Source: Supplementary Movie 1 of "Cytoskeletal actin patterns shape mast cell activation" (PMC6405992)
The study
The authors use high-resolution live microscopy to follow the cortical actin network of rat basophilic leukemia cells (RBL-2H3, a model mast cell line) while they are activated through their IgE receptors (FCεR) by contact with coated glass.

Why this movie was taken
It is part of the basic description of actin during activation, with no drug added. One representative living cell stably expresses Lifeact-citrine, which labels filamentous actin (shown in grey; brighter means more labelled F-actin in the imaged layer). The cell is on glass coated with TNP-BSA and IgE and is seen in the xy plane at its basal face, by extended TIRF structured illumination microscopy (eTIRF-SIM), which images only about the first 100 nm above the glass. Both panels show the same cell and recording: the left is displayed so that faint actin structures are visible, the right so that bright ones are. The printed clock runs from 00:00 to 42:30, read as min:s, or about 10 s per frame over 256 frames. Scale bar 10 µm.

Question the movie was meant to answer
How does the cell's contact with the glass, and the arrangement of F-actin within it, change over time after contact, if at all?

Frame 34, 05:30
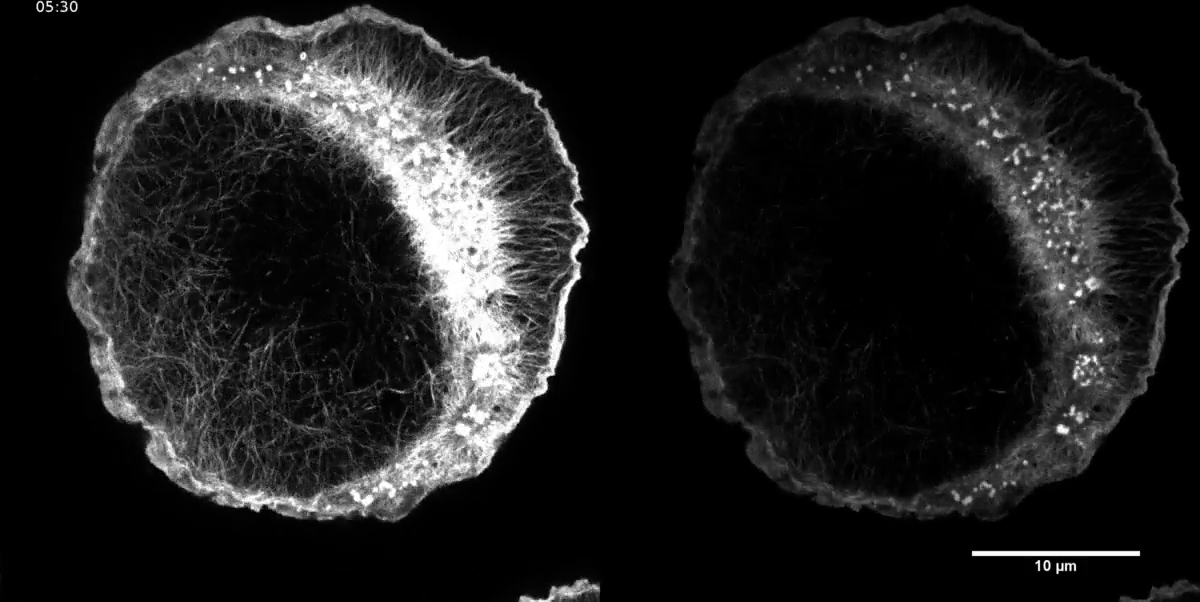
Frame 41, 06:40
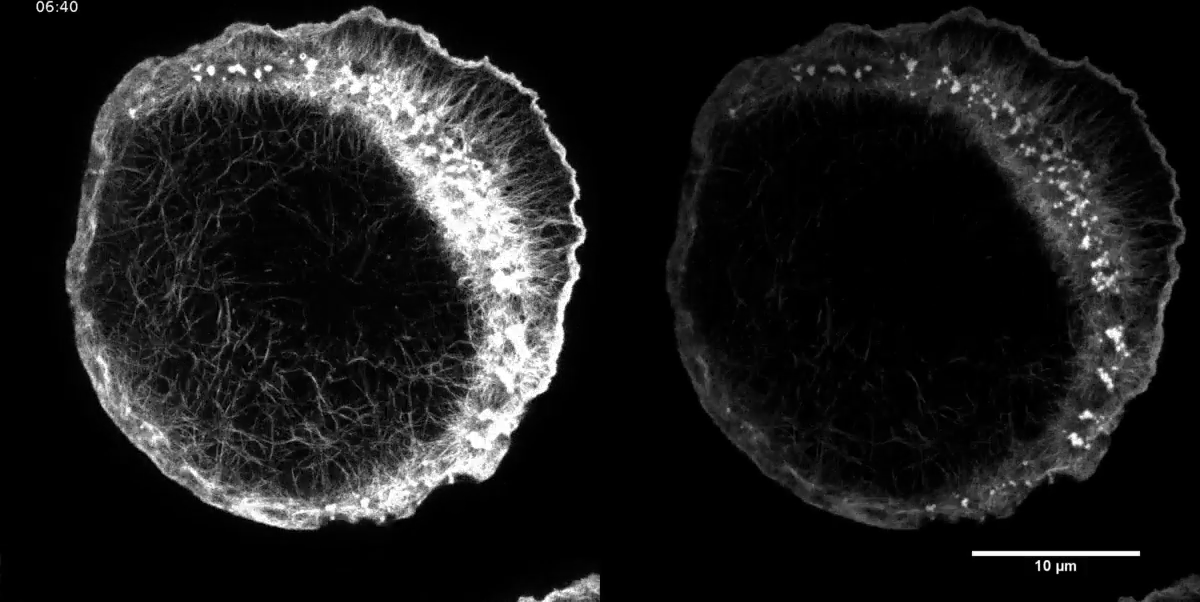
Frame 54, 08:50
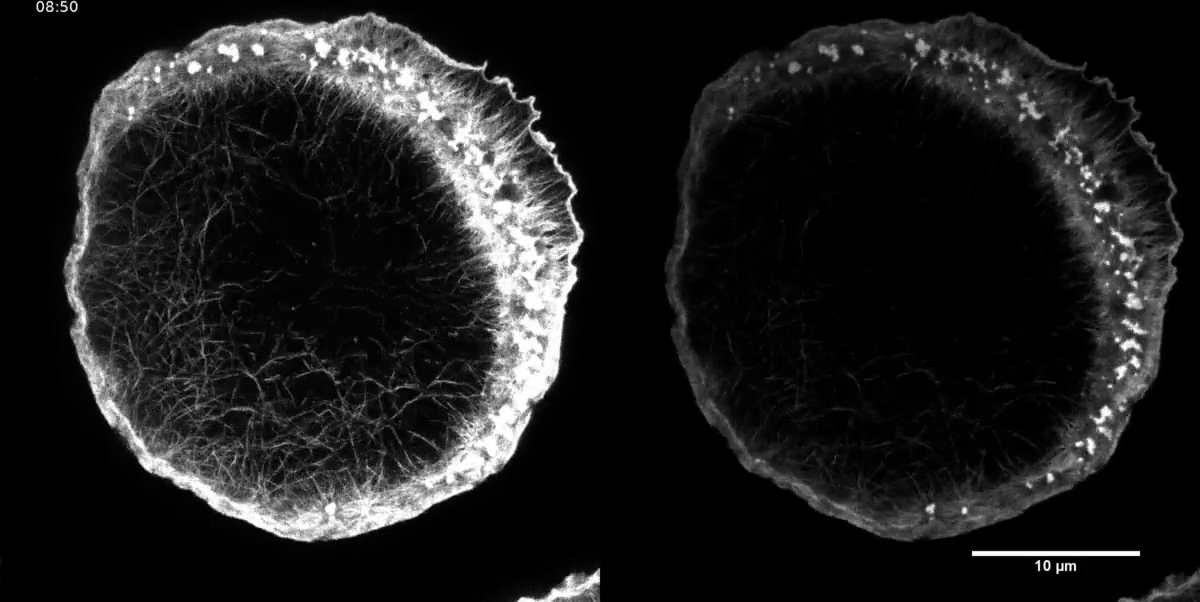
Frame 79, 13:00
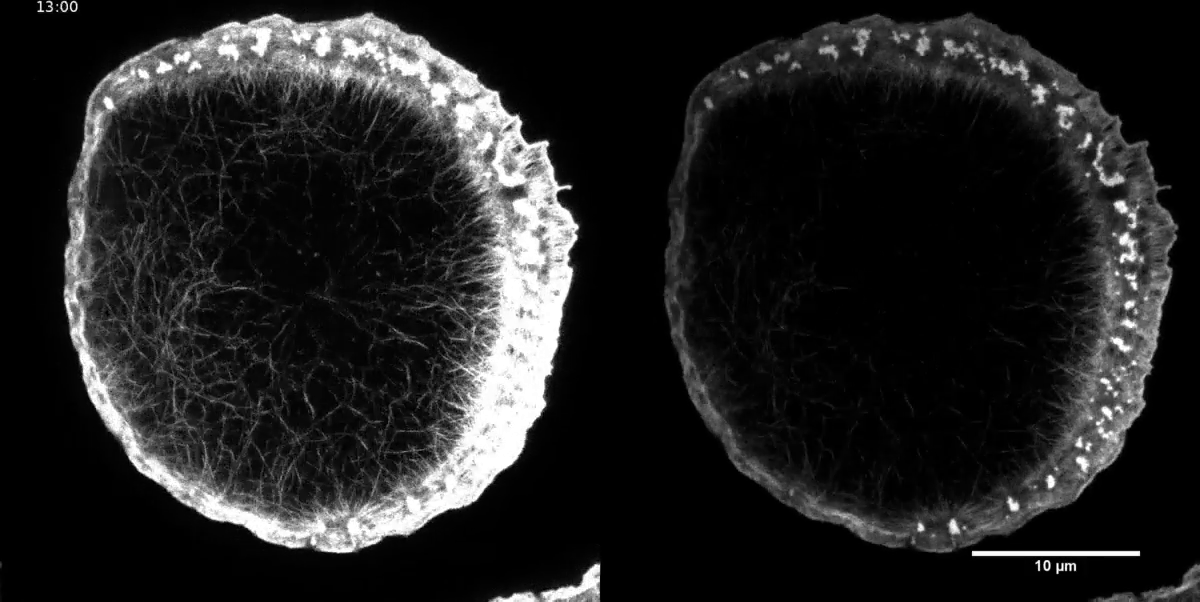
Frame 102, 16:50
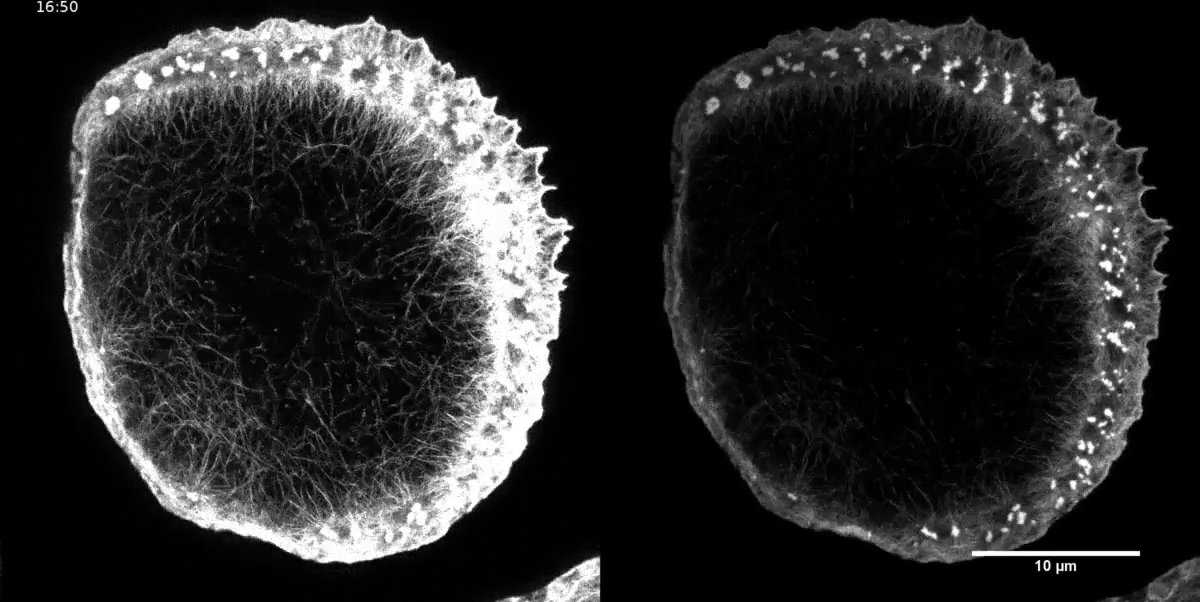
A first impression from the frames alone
A filament brush forms on the clearing side minutes before the band reverses. While the band moves outward, its rear border becomes smooth (05:30-06:40) and radial comb-like filaments lie ahead of it, on the outer side. A fringe returns by 08:50 and is a dense brush pointing into the clearing by 12:00-14:30, before the border clearly moves inward from about 14:00-16:50. Radially aligned filaments thus sit on the side the band moves toward in both directions. They may act as a scaffold or mother-filament supply for Arp2/3 mesh. The notes record the brush but do not treat it as a predictor of reversal.

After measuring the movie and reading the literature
Radial actin fringe appears as band slows down
In one spreading mast cell, a fringe of radially pointing actin filaments grew along the inner border of the actin band while the band was slowing down, minutes before it turned back, but the fringe did not reliably foretell when or where the turn came.

What could not be tested comes first: only one cell with one reversal was available, no formin or Arp2/3 label or inhibitor bears on the brush, and Fig. 4 and the supplementary figures were not opened as images.

The first reader saw something real. As the actin band sweeps to the right its rear border is ragged (f22-32), then clean (f34-41), then grows a fringe pointing into the cleared zone. Radial alignment on the right flank is nil at f26-41, 0.15 at f42-49, 0.27 at f58-66 and 0.31 at f77-88; the left arc never exceeds 0.10, and the known outer comb gives 0.34-0.35. The border threshold does not matter. In 6 of 6 flank sectors the fringe (f39-51) comes before sustained inward motion (f60-81).

The reading placed on it is not supported. Around the cell, 16 of 23 reversing sectors have the fringe first, 3 reverse before it and 4 have no stable fringe, though three of these seven are early wobbles. Among fringe-first sectors the wait runs from 13 to 103 frames. Onset and reversal are weakly related (rho 0.39 or 0.48, depending on definition). With trends removed, alignment does not lead inward speed beyond chance (0.12, null bound 0.16). Raw correlation over f40-130 does favour a lead (0.39 against 0.27), as two trends would.

Filaments also do not simply mark the side of travel. In two of three windows of inward motion the trailing side is at least as radial as the leading one; in f130-150 it is not. The outer comb predates symmetry breaking. In S6, which closes, outer exceeds inner alignment in 6 of 6 sampled frames; S12 agrees but its front is poorly defined. Fig. 2g, by contrast, does show filaments ahead of a front in another cell.

I infer that a slowing border of a dense band keeps or grows a fringe. Alignment rises as speed falls from 72 to 2 nm/s. Yet on the flank the fringe starts 0-15 frames before speed drops below 10 nm/s, so it might help to slow the band; and a slow left arc has none. Growth or survival, and the nucleator, are untested.

The paper reports the reversal and a peak of vortex and aster number then, and its images show the fringe, but the text read does not describe or measure it. The nearest other paper opened, PMC11378572, reports formins 2-4 s before Arp2/3 in mast cell waves. What is left as new is a descriptive timing in one cell.

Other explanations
(1) Brush as scaffold or predictor of reversal (about 15%). For: 16 of 23 reversing sectors, including 6 of 6 on the flank, have the brush first; two sectors without a stable brush (120, 135 deg) reverse only at f201-206. Against: 3 of 23 reverse before the brush (-165, -150, -135 deg) and 4 of 23 reverse with no stable brush (two of those, and -165 deg, are early wobbles at f66-72). Lag among brush-first sectors runs from 13 frames (0 deg) to 103 (45 deg). Onset against reversal: rho 0.39, P=0.10, n=19; another definition gave 0.48, P=0.03, n=20; mean brush against reversal time rho -0.26, P=0.24, n=23. Detrended cross-correlation in reassembly peaks at 0.12 (lag 4 frames), inside the null bound of 0.16. The raw one for f40-130 is 0.39 at 24 frames against 0.27, favouring a lead but expected of two trends; the raw one for f40-205 is negative (-0.42).
Direction rule: during inward travel the trailing side is as radial as, or more radial than, the leading side in 2 of 3 windows (outer/inner f150-180 0.15/0.08, f180-215 0.13/0.12), but less so in f130-150 (0.07/0.10), which fits the rule.
(2) One slow maturation drives both fringe and turn (about 20%). Not separable from (1) or the best explanation with a single reversal.
(3) Artefact of tracking, focus or saturation (under 5%). Against: visible by eye, stable over three thresholds, absent on the left arc in the same frames.
(4) Arms of asters at the band's front, the authors' pattern: may make part of the fringe, chiefly at the bottom; not measured.

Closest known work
PMC6405992 (source, opened): shows but does not describe the fringe; gives pattern number as the correlate of reversal.
PMC11378572 (opened, passages only; nearest other paper): mast cell cortical actin waves in which FMNL1 and mDia3 arrive 2-4 s before Arp3. Same: mast cells and a linear-before-branched order. Differs: seconds in travelling waves, not minutes before a reversal; no filament orientation in the passages read.
PMC5316839 (abstract only, not opened): vortices, stars and asters in the HeLa cortex, Arp2/3-driven.
PMC5481797 (abstract only, not opened): dorsal ruffles as actin fronts that expand and contract.
Left as new: only the measured timing of a radial fringe against slowing and reversal, in one cell. Searches in checks showed no paper on this.

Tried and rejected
Alignment to a fixed centre by broad sector gave the same picture but was noisy; replaced by border-normal alignment. First measurement of S6 and S12 at native magnification gave values near zero on both sides (S6 inner 0.01-0.04, outer 0.00-0.08; S12 similar) even where combs are plain by eye, and did not show outer above inner in every frame; repeated after rescaling to the main movie's pixel size (outer above inner in 6 of 6 sampled S6 frames and 9 of 9 S12 frames). S12's smooth-edged hole hardly moves while patches shift, so its border is a poor front and it is a weak counterexample. Two scripts failed without usable results.

